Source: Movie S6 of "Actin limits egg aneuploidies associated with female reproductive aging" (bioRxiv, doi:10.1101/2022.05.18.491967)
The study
The authors examine eggs from young and aged mice and ask whether the actin cytoskeleton influences how sister chromatids behave when the cohesin linking them is reduced. They combine cytoskeletal drugs with TRIM-Away, in which an injected antibody and the ubiquitin ligase TRIM21 send a target protein for degradation.

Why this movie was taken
It is a solvent-control case. A living, metaphase II-arrested egg from a young mouse, expressing TRIM21, was treated with DMSO and injected with a low concentration of antibody against the cohesin subunit Rec8, to degrade it only partly (frame label: "Partial Rec8 Depletion"). H2B-mRFP marks the chromosomes; the caption calls it magenta, but the frames show it in grey/white. Left: wider view with clock and 10 µm scale bar. Right: apparently an enlargement of the chromosome region, without its own scale bar. Confocal stacks (about 40 µm deep, 1.5 µm steps), probably shown as projections, every 5 min from 0 to 180 min. Some frames repeat; any white arrows were added by the authors. Spindle and actin are not labelled.

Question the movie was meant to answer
How do the chromatids' positions and arrangement change, if at all, over three hours after partial Rec8 depletion in a control egg?

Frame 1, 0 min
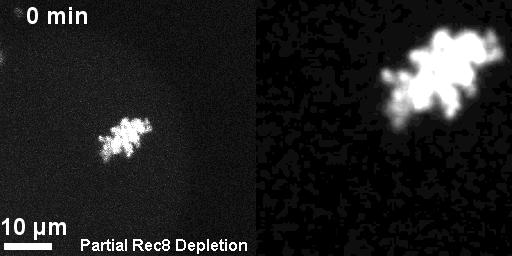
The egg is paused at metaphase II, holding 20 chromosomes (in a normal mouse egg), each a pair of sister chromatids joined mainly near the centromere by cohesin containing Rec8. From other work, spindle microtubules pull sister kinetochores toward opposite poles, and cohesin resists; that tension keeps the pairs lined up at the spindle equator. Cytostatic factor keeps the APC/C in check, so separase stays inactive and Rec8 is normally not cut until fertilisation. Here TRIM21 and the Rec8 antibody bypass separase by sending part of the Rec8 to the proteasome, weakening the linkage without releasing the arrest, somewhat as cohesin loss does in aging eggs. DMSO should leave actin intact, so this egg gives the baseline for drug-treated ones.

At the start, the chromosomes are still gathered as a metaphase-like group: H2B-mRFP marks one compact, elongated mass roughly 13 µm long, probably the plate seen near edge-on, with condensed arms projecting from its sides. No chromatids lie clearly apart from it. Small knobs and a dimmer cluster at one end are probably peripheral chromosomes, perhaps at another depth, though early loosening is possible. Individual sister pairs cannot be resolved, so enough cohesion seems to remain to hold the plate, but how much Rec8 is left is unknown.

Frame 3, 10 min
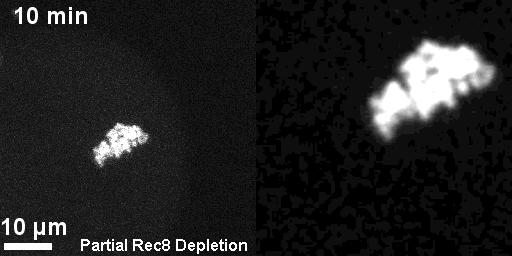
The plate is still holding, so the Rec8 that remains is probably enough to resist the spindle's pull on most sister pairs. The chromosomes within it are shifting, though. At 5 min H2B-mRFP still marks one nearly continuous mass. By 10 min small gaps have opened inside it, and a notch partly sets off the chromosomes at one end, while the group's overall length barely changes.

This notch divides neighbouring chromosomes along the plate. It does not split the plate into two sets moving toward opposite poles, so it gives no sign of anaphase-like separation. Ordinary metaphase jostling, as microtubules push and pull on kinetochores and arms, or a slight tilt of the plate could open such gaps. Early loosening from weakened cohesion is also possible, but one time point cannot distinguish these. The dim end cluster has brightened without leaving the group, which fits peripheral chromosomes changing depth or orientation better than chromatids escaping.

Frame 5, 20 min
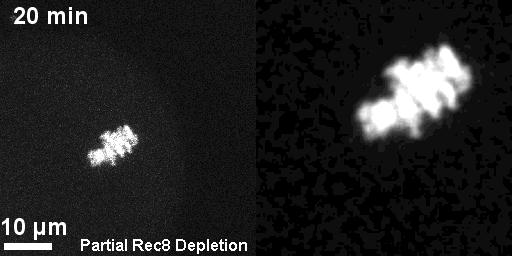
The sister pairs are still holding together as one plate 20 min in, while the chromosomes within it keep rearranging. H2B-mRFP shows the internal gaps seen at 10 min largely closed and a new one opening between neighbouring arms near one edge. Such gaps come and go, which fits metaphase jostling or a changing tilt of the plate better than steadily failing cohesion.

By 20 min several chromosomes appear as short bars lying across the plate, their ends projecting from both broad sides. If the plate is edge-on, they run roughly along the spindle axis, as expected if sister kinetochores are pulled toward opposite poles, but the unlabelled spindle leaves this a guess. Slight stretching of weakened pairs could look similar.

The end cluster is now rounder and narrower than the main group but stays attached, and the plate has not lengthened. No chromatid has visibly escaped, so enough Rec8 probably remains for now.

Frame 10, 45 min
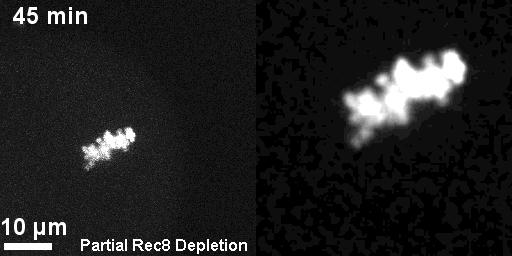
Most of the plate is still holding, and its main group has become narrower across its presumed spindle-facing width, mostly by 30 min, while overall length changes little. Widespread failure of sister cohesion should scatter chromatids toward the poles and broaden the plate, so the narrowing suggests that enough Rec8 probably remains on most pairs. Rotation of the plate in projection could also narrow it.

The end cluster behaves differently. From 25 min it sends out a dim process from one broad side of the plate, and this persists to 45 min, reaching roughly 2-3 µm, still joined to the cluster. Its persistence makes it more than the transient gaps seen earlier. It could be a chromatid starting to be pulled poleward as its linkage weakens, or simply a long arm of an intact pair swinging out; H2B-mRFP cannot tell them apart. Small knobs along the opposite side, clearest at 40 min, partly merge again by 45 min, so they are probably shifting arms or chromosome ends rather than escaped chromatids.

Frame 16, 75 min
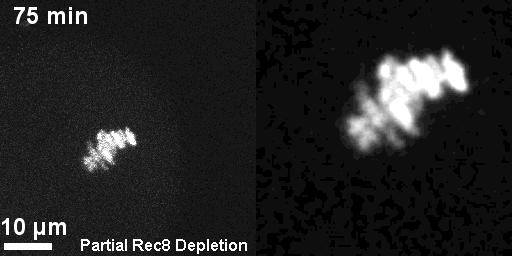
The plate is loosening in its arrangement but not coming apart, so the remaining Rec8 probably still links most sisters. From 55 min, H2B-mRFP resolves several chromosomes as roughly parallel bars across the plate. The clearest, at the end opposite the dim cluster, is about 4-5 µm long and stays attached to or right beside its neighbours. Such bars could be sister pairs stretched along the spindle axis as cohesion weakens, or intact pairs brought edge-on by plate rotation.

The plate has also broadened again, so its earlier narrowing is weak evidence for strong cohesion. By 75 min its two halves sit out of step and the end cluster is more diffuse, suggesting poorer alignment, although that cluster may also have shifted in depth.

The process from the end cluster is no longer distinct by 60 min, making a swinging arm likelier than a chromatid being drawn poleward. A knobbed projection mid-plate at 60 min likewise falls back by 70 min. No chromatid has clearly escaped.

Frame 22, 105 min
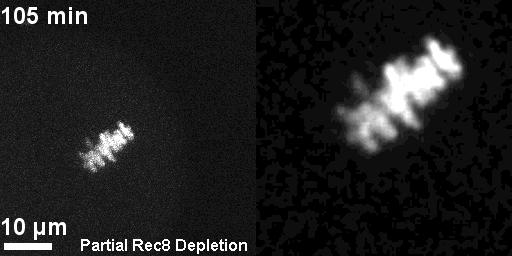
The spindle is still holding most chromosomes in one plate, now straighter and about as long as at the start, so enough Rec8 probably remains to oppose its pull. H2B-mRFP shows the two out-of-step halves coming back toward a common line by 105 min, arguing against steadily worsening alignment, although plate rotation could contribute.

The chromosome at the end opposite the dim cluster stands slightly apart at 80-85 min, then rejoins its neighbours by 95 min. It moved along the plate rather than poleward. A bar there appears to lengthen from about 4 to 5 µm by 100 min, then shortens slightly. That could be a sister pair stretching and recoiling, or a change of tilt.

A different faint process, on the opposite broad side from the one seen at 25-50 min, stands out beside the dim cluster. It begins at 75 min, is nearly separate at 80 min as a rod 2-3 µm long, and remains to 105 min, sometimes barely connected. It could be a displaced chromatid or a long arm swinging out; no matching body lies opposite, and it does not progress poleward.

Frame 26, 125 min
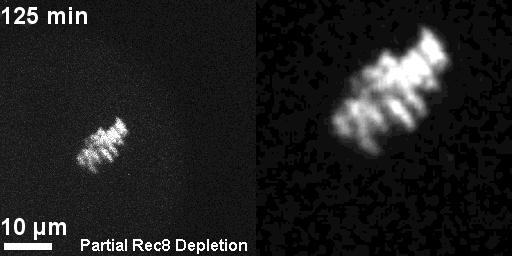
The plate is loosening across its width, the direction in which weakened sister pairs would be expected to separate. After narrowing at 110 min, it broadens to roughly 7 µm by 125 min, with little change in length. From 115 min H2B-mRFP picks out a mid-plate bar extending from one broad side. By 125 min it is a distinct body about 3 µm long, and a dim seam partly divides it and its neighbours from chromosomes on the opposite side.

This seam runs along the plate, unlike most earlier gaps, which lay between neighbouring chromosomes. Some sisters may therefore be starting to part as the spindle pulls against reduced Rec8. Plate tilt, or whole pairs sitting off the equator, could look the same, and the seam is clear only at 125 min. No two sets are moving poleward.

The faint process beside the dim cluster is still visible at 110 min and merges into the group by 115. An arm falling back or a displaced chromatid returning would both look like this, so its identity stays open.

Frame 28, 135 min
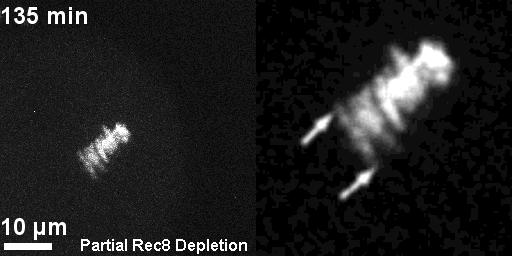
One chromosome pair at the plate's dimmer end is probably being stretched along the spindle axis, and its sister chromatids may be starting to part. The authors' arrows bracket opposite ends of this H2B-mRFP signal: they lie about 3.5 µm apart at 130 min and roughly 6 µm at 135 min. The signal thins and tapers toward both broad sides, as expected if opposing microtubules pull on sisters held by too little Rec8. Faint signal still joins the two ends, so this could be a strained intact pair, two overlapping chromosomes or a change of tilt. A process already reached out from this end at 125 min and was gone at 130, so the stretch may still recoil.

Failure appears local, because most chromosomes keep their places and the plate does not divide into two sets. The lengthwise seam at 125 min had closed by 130, so my suggestion of several sisters parting there was premature. Near the brighter end, a small knob becomes a longer spike, perhaps a swinging arm.

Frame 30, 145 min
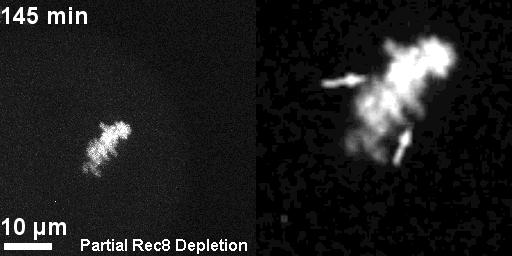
The spindle has probably pulled one sister pair apart at the dimmer end of the plate, the strongest sign so far that the remaining Rec8 is too little to hold every pair. By 140 min the stretched H2B-mRFP signal has become two small, similarly dim bodies on opposite sides of the plate, with centres about 6.5 µm apart. One lies roughly 1 µm beyond a short string of knobs trailing from the plate's end; the other is only narrowly set off from the group. No direct bridge shows between them, though the plate's end lies partly in between and could hide one. The 135 min stretch therefore did not simply recoil next. Two unrelated chromosomes straying from the plate remain possible.

The rest of the plate does not divide, which argues against anaphase and for a local loss of cohesion.

By 145 min neither body stands apart. Two dim lobes about 2.5 µm apart now hang from that end, perhaps the same chromatids moving back as attachments change. However, the authors' arrows now point farther along the plate, at its opposite edges, so they may be following these chromatids there or marking another pair.

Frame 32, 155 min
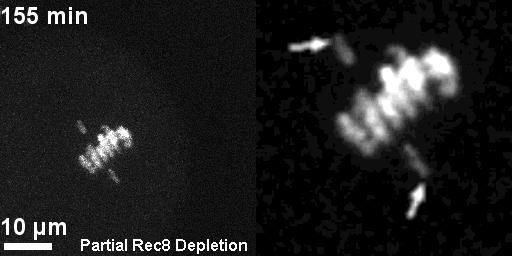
The spindle has now very probably pulled one sister pair fully apart. At 150 min H2B-mRFP shows a thin bar about 8 µm long across the plate, tapering toward both sides, as expected of sisters strained by opposing microtubules. By 155 min two dim rods about 3 µm long lie well clear of the plate on opposite sides, their centres roughly 12 µm apart with no visible bridge. They are similarly faint, mirror each other across the plate and point along the presumed spindle axis, so single chromatids heading for opposite poles fit better than two stray chromosomes.

The other chromosomes remain as bars across one plate, so this is local cohesion failure, not anaphase.

If the arrows follow one pair, the bar at 150 min can be read two ways. The sisters may still have been tethered, with the last cohesin links giving way within the next 5 min. Or they had already parted by 140 min, returned, and lay overlapping or end to end before parting again; the bar's thin upper part and brighter lower part would allow this. The arrows could instead mark a different pair.

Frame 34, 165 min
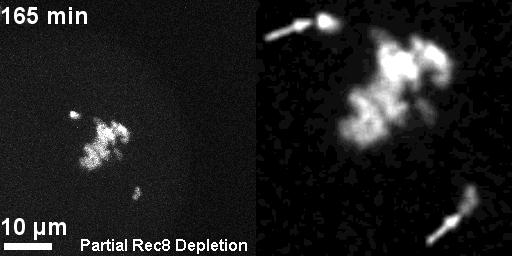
The spindle is carrying the two separated chromatids toward opposite poles, which strongly supports the complete loss of linkage between one sister pair. The arrowed bodies go from about 12 µm apart at 155 min to 19 µm at 160 and 21 µm at 165. The slowdown fits chromatids nearing the poles, although the poles are unlabelled. One stays about 9 µm from the plate centre after 160 min while the other moves out to about 12 µm. By 165 min the nearer looks compact and brighter and the farther has turned, probably through reorientation or a change in depth.

A second pair may now be failing. A dim body about 2 µm long sits just off one side of the plate at 160 and 165 min, and by 165 a faint tapered process extends from the opposite side. A displaced chromosome or arm could look the same.

The remaining plate is more ragged and its halves are offset, but most chromosomes stay near the equator, arguing against anaphase.

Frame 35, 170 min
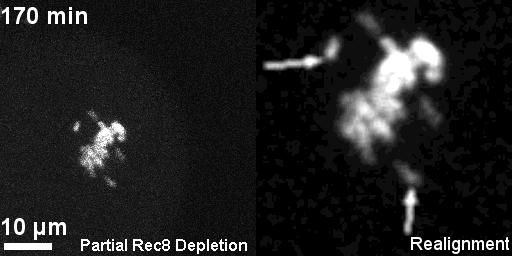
The two separated chromatids have reversed and are now moving back toward the spindle equator, so losing their sister did not commit them to the poles. Their spacing falls from about 21 to 14 µm: the farther one has moved roughly 6 µm, partly toward the plate's dim end, and the nearer about 2 µm. The authors label this "Realignment", but neither chromatid has rejoined the plate. In true anaphase, chromatids should keep going poleward; this egg is probably still arrested with high CDK1 activity, letting unstable kinetochore attachments detach or switch poles while microtubule motors push chromatids inward. Attachments are not visible, and at 5 min intervals chromatid identity rests on the authors' tracking.

The case for a second separating pair is stronger. The faint process seen at 165 min is now a dim body just beyond a peg on the plate, roughly 10 µm from the dim body persisting on the opposite side. Two displaced chromosomes remain possible. Most chromosomes stay near the equator, though the dim end looks looser.

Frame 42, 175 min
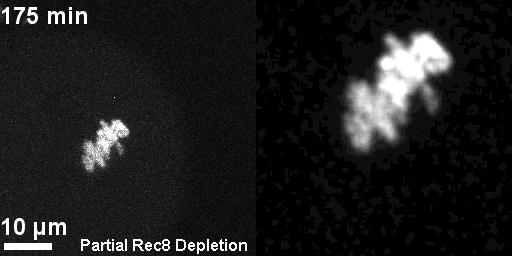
The spindle has probably drawn both separated chromatids back into the plate, completing the realignment begun at 170 min. Neither remains apart at 175 min, and H2B-mRFP marks one more compact group about 14 µm long. Each had to cross at least about 4 µm to reach the plate, a plausible distance given the previous interval's speed. Movement out of the imaged depth is possible but less likely for both at once. Rejoining the plate does not restore cohesion: each chromatid is probably balanced by unstable or two-sided microtubule attachments and pushing on its arms, and could stray again.

The suspected second pair also closes in. One dim body now touches the plate's side, while its possible partner has merged with the peg opposite or left view, so full separation there remains unproven.

Because separated sisters can evidently return within 5 min, the closing at 145 min and the continuous bar at 150 are compatible with real separation at 140. The egg still shows no anaphase.

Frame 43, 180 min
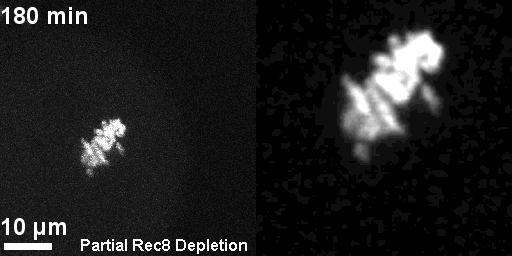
The spindle is still holding most chromosomes near its equator at the end of recording, but the realigned plate remains unsettled. At its dim end, H2B-mRFP resolves two bars about 4 and 5.5 µm long lying across the plate. These are probably strained pairs or chromatids aligned with microtubule forces, although a change of tilt could also sharpen them.

A faint body 1-2 µm across now sits just beyond that end, where the cluster's tip lay at 175 min, so its neighbours may have drawn away from it. It could be one of the returned chromatids straying again, as an unlinked chromatid might, or a chromosome arm. The suspected second pair is still unresolved: its dim body persists beside the plate, now slightly detached, with no clear partner opposite.

Over three hours, this control egg probably lost cohesion completely in one pair, whose chromatids moved poleward and then largely returned, without anaphase.

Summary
In a metaphase II egg, spindle microtubules pull sister chromatids toward opposite poles while Rec8-cohesin holds them together. Antibody and TRIM21 should remove part of that Rec8 without lifting the arrest. From 0 to about 125 min, the linkage left on most pairs was probably sufficient: H2B-mRFP showed one plate about 13 µm long that shifted, narrowed and broadened reversibly. Faint processes left its dimmer end, from one broad side at 25-50 min and from the other at 75-110 min, the second nearly separate at 80 min; both fell back, and whether either was a chromatid is unknown. From 130 min, chromatin at the dimmer end was stretched across the plate, reaching roughly 6 µm at 135 min. Two bodies lay on opposite sides at 140 min, were back near the plate at 145, and a thin 8 µm bar spanned it at 150. At 155 min two rods lay 12 µm apart, very probably separated sisters. They reached 21 µm at 165 min, reversed to 14 µm at 170, and had apparently rejoined the plate by 175. At 180 min the plate was still unsettled, with one dim body beside it and another beyond its end. The plate never divided into two sets, so anaphase did not occur.

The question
Partly answered. In this control egg most chromosomes stayed near the spindle equator for three hours, but their arrangement loosened. One pair very probably separated, moved poleward and largely returned. Frames at 0 and 45 min show the intact plate, 135 the stretching, 155-165 the separation, and 170-175 the return; 180 min shows that alignment remained imperfect. The movie cannot count separated pairs, because sisters are unresolved within the plate, nor confirm chromatid identity between 5 min frames. One egg, without an undepleted egg or a Rec8 measurement, cannot prove that depletion caused the separation. Actin's role requires comparison with drug-treated eggs. In the study's other DMSO movie (S5) a stray body about 12 µm from the plate also rejoined it, while in a Cytochalasin D egg (S7) chromatids scattered widely by 180 min; single examples only suggest a difference.

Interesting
1. Separated chromatids reversed together between 165 and 170 min. Microtubule attachments may have switched poles, or motors may have pushed the arms inward. Reversal is fairly certain, its mechanism a guess. In fly mitosis, near-complete cohesin loss leaves chromosomes cohered but with unstable spindle attachments (PMC6168270), so loose attachment is plausible here. Faster imaging with labelled kinetochores and microtubules, with or without Aurora kinase inhibition, would test this.

2. Clear separation at 155 min followed at least 20 min of intermittent stretching, with apparent recoil at 145 min. The last cohesin links may yield abruptly after repeated strain, or sisters may have already parted at 140 min and met again. Confidence is low to moderate. Labelled centromeres imaged every 30 s, with reduced microtubule pulling as a comparison, could distinguish these.

3. The clearest stretching began at the plate's end, and a suspected second pair (160-180 min) remained unresolved. Peripheral pairs might experience different forces, or simply be easier to see. Confidence is low. Mapping separation sites in 3D across many eggs, alongside Rec8 staining per chromosome, would test whether position or residual cohesin predicts failure.

